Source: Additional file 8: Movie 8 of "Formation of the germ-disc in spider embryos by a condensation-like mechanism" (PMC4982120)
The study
The author studies how the germ-disc, the region that will give rise to the embryo proper, is set up in the common house spider Parasteatoda tepidariorum, using live imaging, membrane and cytoskeleton stains, inhibitor injections and cell tracking.

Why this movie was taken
It is part of the cell-tracking work on embryos with no inhibitor treatment described. One embryo is followed in bright field at room temperature, starting at the 64-cell stage; parts of neighbouring embryos show at the edges. There is no fluorescent marker. The pale patches are nuclei with their attached perinuclear cytoplasm; cell outlines cannot be seen. Coloured dots were added for tracking: each of five colours (red, yellow, magenta, blue, orange) marks one starting cell and its tracked descendants. Only about half of the embryo's cells are visible. Single panel; the printed clock is in hours, from 0 h to 11 h. No scale bar is given.

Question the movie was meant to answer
Where do the tracked cells and their descendants end up in the embryo, and how do their number and spacing compare with those of the untracked cells?

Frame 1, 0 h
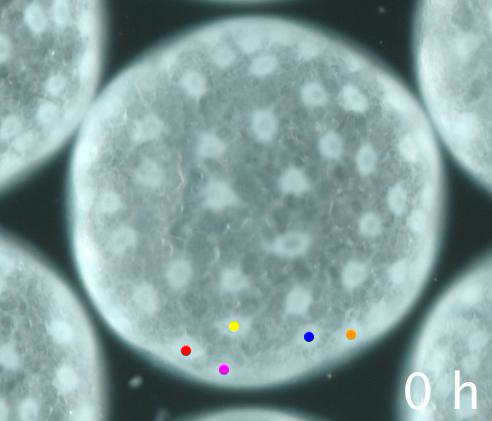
The embryo is at the 64-cell stage, and its cells have not yet sorted into germ-disc and extra-embryonic regions. In Parasteatoda, the cleavage nuclei are known to divide within the yolk and move out to the surface, each carrying an island of yolk-poor cytoplasm; membranes already separate the cells by this stage (PMC7082966, PMC9535882). Each cell is therefore probably a large, yolky block, of which we see only the nucleus and its cytoplasm, pale against the yolk. From other work, most of these surface cells later gather into the dense germ-disc, while a smaller group opposite its centre stays sparse over the yolk (PMC9535882, PMC9574639).

About thirty islands are visible, as expected for half of 64 cells. They lie well apart with yolk between them, and I see no dense cluster that would mark a germ-disc. Several have ragged outlines, probably strands of cytoplasm reaching into the yolk, and one is stretched around a darker centre, perhaps preparing to divide.

The five tracked cells lie near one margin of the visible surface. Tracking asks whether their descendants stay there or move, and whether crowding, if it comes, reflects extra division or cells drawing together. Their position does not yet reveal their fate.

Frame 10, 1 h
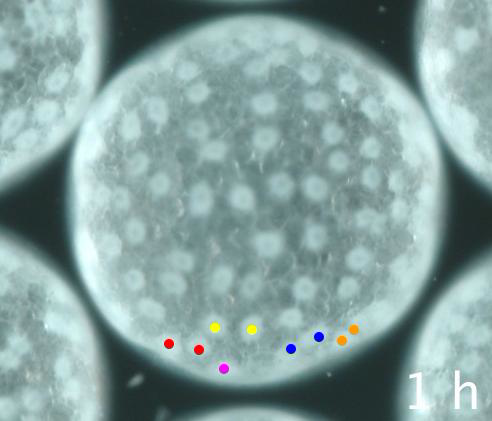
The embryo goes through a round of cleavage, from 64 cells towards 128, and the divisions are only loosely synchronous. Islands near the middle of the visible surface stretch, become two-lobed and split first, while several towards one side follow later. Among the tracked cells, yellow divides first, red and blue next, and orange last. Magenta still has one dot, so it is either late or has a daughter hidden beyond the margin.

Sister islands move apart and round up, many with a darker centre that is probably the re-formed nucleus. Spindle elongation and astral microtubules probably drive this separation, and each daughter inherits a smaller share of cytoplasm, since cleavage adds no growth. The stretched island did divide, as did ragged ones, so their outlines probably reflected mitotic rearrangement more than resting strands.

The tracked descendants remain near their starting margin. Islands are closer together across the surface because there are more of them; I see no gathering into a germ-disc.

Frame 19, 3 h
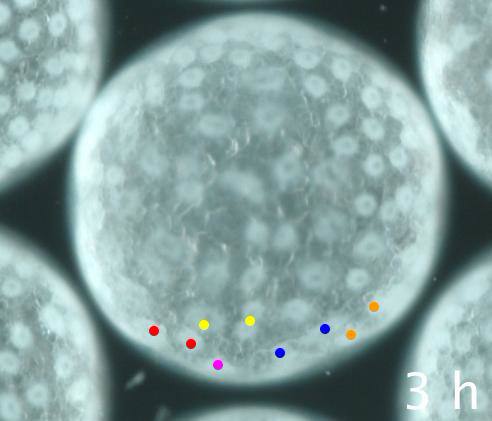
After a long interphase, the embryo starts its next round of cleavage, from about 128 cells towards 256, and again the middle of the visible surface leads. For much of the interval the islands stay compact, with a darker nuclear centre. Central islands then broaden and fade, and by 3 h one large island has been replaced by two small, close daughters. Neighbours are still diffuse or stretched, while those along the side that lagged last time keep crisp, ringed nuclei. The order of division is thus partly repeated, as expected if daughters inherit their mother's timing. The broadening probably reflects nuclear envelope breakdown and cytoplasm spreading around the spindle, though islands sinking slightly out of focus could add to it.

No tracked lineage gains a dot. Sisters drift apart, orange and blue most clearly, probably as their cells settle into even spacing. Magenta is still single, so a hidden daughter now seems likelier than a short delay. The tracked cells spread locally, with no germ-disc gathering yet.

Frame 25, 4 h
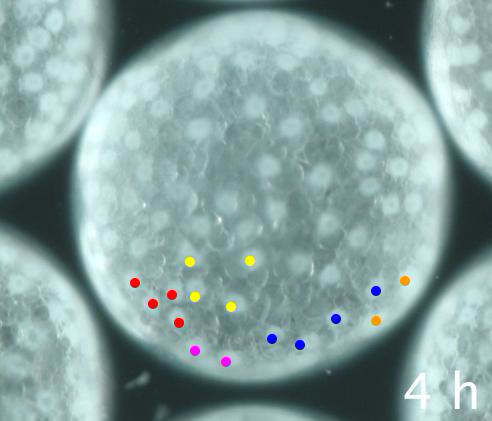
The embryo passes through most of the cleavage towards about 256 cells, and the surface layer shifts relative to our view. The tracked nuclei rise from 9 to 16, again with yellow first, then red and blue, while orange, on the lagging side, still has two. Repeating this order strengthens the case for inherited cycle timing. Magenta now splits, alongside neighbours finishing their second division. That fits an earlier daughter hidden beyond the margin, but a long delay remains possible.

Yellow and red descendants move well in from their starting margin, and untracked nuclei at the centre and well ahead of it move the same way through similar arcs, about 9 to 14 degrees in the last half hour. Such shared movement suggests the embryo rolled or its surface shifted as a sheet, rather than tracked cells migrating alone. Yet red and orange also draw apart sideways, which simple rolling would not explain, so this region is probably spreading too. Large, round, rimmed bodies, probably yolk granules, become visible between the nuclei. Central nuclei remain widely spaced, with no clear germ-disc.

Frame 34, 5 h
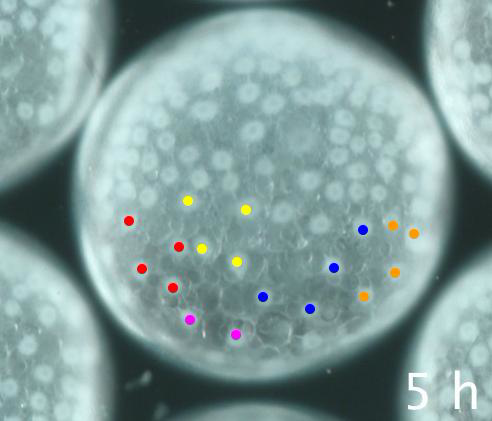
The embryo now shows its first clear asymmetry: nuclei draw closer together away from the tracked margin, leaving a sparse, yolk-rich area with large, round yolk granules behind. Tracked and neighbouring untracked nuclei travel the same way, but those near the tracked margin move about 15 degrees of arc, those in the middle about 12, and those ahead only 4 to 9. Rigid rolling should carry central and moderately off-centre nuclei by similar amounts, so this gradient points to surface convergence, although some rolling may add to it. Untracked nuclei that can be followed without dividing end up about a quarter closer together, so crowding begins by cells approaching one another.

The tracked side does not crowd in this way. Red and magenta nuclei spread apart on the curved surface and blue slightly, while the widening between yellow nuclei is nearly all lost foreshortening as they leave the margin. Part of the spread is young sisters separating, but it fits this side stretching or thinning. Cell motility or cortical tension could drive the shift; neither is visible here.

Division also raises density. Orange goes from two nuclei to four, and the lagging side beside it fills with small islands, while the other tracked counts stay unchanged. One central nucleus broadens and fades, probably leading the next round. This may be the start of germ-disc condensation, but no boundary is visible.

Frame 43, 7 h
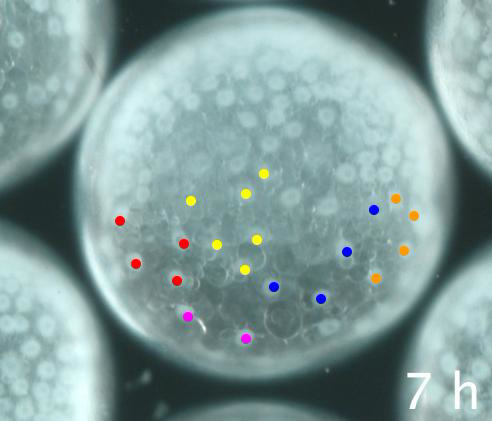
The embryo keeps building unequal nuclear density, now through uneven division and uneven movement. Untracked nuclei ahead of the tracked cells broaden and fade, and many smaller islands then appear far from the tracked margin, so that region has divided. Others nearer the middle are diffuse at 7 h, probably in mitosis themselves. Among tracked nuclei only two yellow ones split, taking yellow from four to six; red, blue, orange and magenta gain none. Cleavage is therefore becoming less synchronous even within a lineage, perhaps as cycles lengthen, though the others may simply be late.

Orange, blue and nearby untracked nuclei move toward the denser area, while red and magenta advance little. A slight turn of the embryo could contribute, but red does not move the opposite way, so local convergence or stretching remains likely. Tracked nuclei stay widely spaced over exposed yolk, suggesting that many are being left outside the forming germ-disc, although its edge is still indistinct.

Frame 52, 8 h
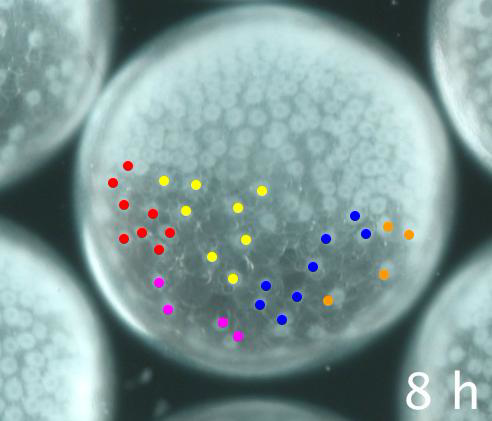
The embryo completes most of its next round of division, and the contrast between closely packed and sparse nuclei sharpens into what is probably the forming germ-disc. The untracked nuclei that were diffuse at 7 h give way to many small islands, which supports their having been in mitosis. Among tracked cells, yellow finishes first, blue and red follow to reach eight each, and magenta goes last from two to four. Orange keeps four, so it still lags.

Tracked nuclei nevertheless remain spread over yolk, with some red, yellow, blue and orange nuclei reaching the edge of the dense area. Since most of them also divided, a difference in division alone seems unlikely to explain the crowding; convergence probably contributes, though untracked divisions cannot be counted.

Red moves up its flank toward the dense area while orange moves back on the opposite flank and magenta shifts sideways. Untracked nuclei inside the dense area follow the same rotation, about 9 degrees in the last hour. The embryo, or its whole surface layer, is therefore turning, and these displacements should not be read as convergence.

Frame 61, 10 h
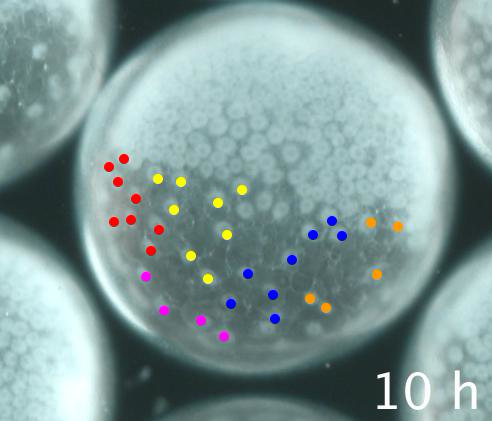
The germ-disc now has a recognisable edge. Closely packed untracked nuclei give way abruptly to scattered nuclei over darker yolk, with a few intermediate islands left at the border. Those straggling islands draw together and a little closer to the packed region, while neighbouring yellow nuclei hardly advance relative to it. On the red and yellow flank, disc nuclei that can be followed without dividing come about a tenth closer together, whereas spacing among tracked nuclei is unchanged. The edge therefore probably sharpens as cells on the disc side compact, through adhesion or cortical tension that we cannot see here.

Division adds little on the sparse side: one orange nucleus splits late, taking orange from four to five, while red, yellow and blue stay at eight and magenta at four. The small, crowded islands deeper in the disc and along its blue and orange flank may include new daughters, but they cannot be counted reliably.

Most tracked nuclei drift the same sideways direction as untracked islands at the border and inside the disc, by about 4 to 5 degrees of arc, supporting continued turning of the embryo or its surface layer. Most tracked descendants now lie outside the disc, with upper red, yellow, blue and orange nuclei near its edge. They are probably becoming extra-embryonic, though border cells could still join.

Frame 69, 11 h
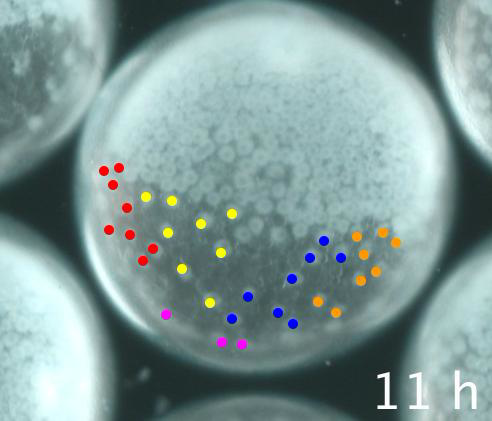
The germ-disc keeps filling with smaller, tightly packed islands, while the lagging orange lineage finishes its third division. Three orange nuclei, two of them beside the disc edge, split early in the interval, taking orange from five to eight. It now matches red, yellow and blue, so these cells differ in timing but have completed the same number of divisions. The sparse cells have not simply stopped dividing. Inside the disc, some larger islands blur and give way to smaller ones, probably daughters. Disc nuclei that can be followed without dividing keep nearly the same spacing, so division probably now adds more to the crowding than further convergence.

Mostly later, border islands, yellow and blue nuclei move together away from the disc centre, and the edge moves with them. Islands deep in the disc move the same way and as far, about 6 to 7 degrees of arc, so the embryo or its surface layer is probably still turning and the disc need not be spreading; invasion by tracked cells is not seen. Magenta loses one dot near the margin in the last frame, more likely because its island could no longer be made out than by death. Tracked descendants end mostly outside the disc, widely spaced, with several at its border.

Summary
The spider embryo turns an evenly spaced layer of nuclei, each in its own cytoplasmic island, into a dense germ-disc beside a sparse, yolky region. At 0 h the islands lie well apart. Loosely synchronous divisions follow around 1 h, 3 to 4 h and, less synchronously, 6 to 11 h, and the islands become smaller because cleavage adds no growth. Between 4 and 5 h nuclei shift away from the tracked margin by unequal distances, and untracked nuclei that do not divide end up about a quarter closer together, so surface convergence starts the crowding. By 8 h packed and sparse regions contrast strongly, and by 10 h a fairly sharp edge separates them, with a further, smaller approach of disc nuclei on one flank. Between 10 and 11 h the late orange lineage finishes its third division while the disc fills with smaller islands and undivided disc nuclei keep nearly the same spacing, so division probably adds more at that stage. From about 7 h disc and tracked nuclei also turn together, so the embryo or its surface layer rotates, which complicates the paths. Adhesion or cortical tension may drive compaction, but neither is visible here.

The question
The movie answers this in large part. The fate of position is fairly clear: at 8 and 11 h most tracked descendants lie outside the dense disc, with some red, yellow, blue and orange nuclei at its border. They are probably becoming extra-embryonic, although border cells could still join. Spacing is also clear: at 10 h a tracked nucleus is typically about one and a half times as far from its nearest neighbour as a disc nucleus is. Number is partly answered. By 11 h red, yellow, blue and orange each have eight nuclei, so they kept dividing, and magenta shows three after losing one from view. Disc nuclei look far more numerous, but they were not tracked and half the embryo is hidden. In the companion tracking movie of another embryo (Movie 7), two disc and two extra-embryonic lineages both end at four and eight nuclei by 8 h, so extra division is not needed for the early crowding. Convergence without division is measurable here from 4 h; how much later disc divisions add cannot be counted.

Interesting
1. From 8 to 11 h, disc islands on the blue and orange flank are smaller and more tightly packed, right up to the edge, than those beside the yellow nuclei. That flank divided late and already had small islands at 5 h, so an extra division is not the only explanation; cells there may simply carry less cytoplasm. I am fairly sure of the pattern, less of the cause. Tracking labelled nuclei inside the disc by light-sheet imaging would test this.

2. Orange descendants divide late in every round, yet reach eight by 11 h. Cycle timing may be inherited or set by local yolk and cytoplasm. The delay is clear, but one embryo cannot separate these causes. Tracking sister lineages in several embryos and measuring cytoplasm per nucleus would help.

3. Between 4 and 5 h, nuclei near the tracked margin advance about 15 degrees of arc and those ahead only 4 to 9, before the disc has an edge. Directed convergence therefore probably begins before the disc is recognisable, as in other work where uneven cell density appears about 4 h after the 64-cell stage (PMC9535882). I am fairly sure, because rigid turning cannot bring undivided nuclei closer together. Multi-view imaging could remove whole-embryo rotation, and local laser cuts or actomyosin inhibition could test the force.

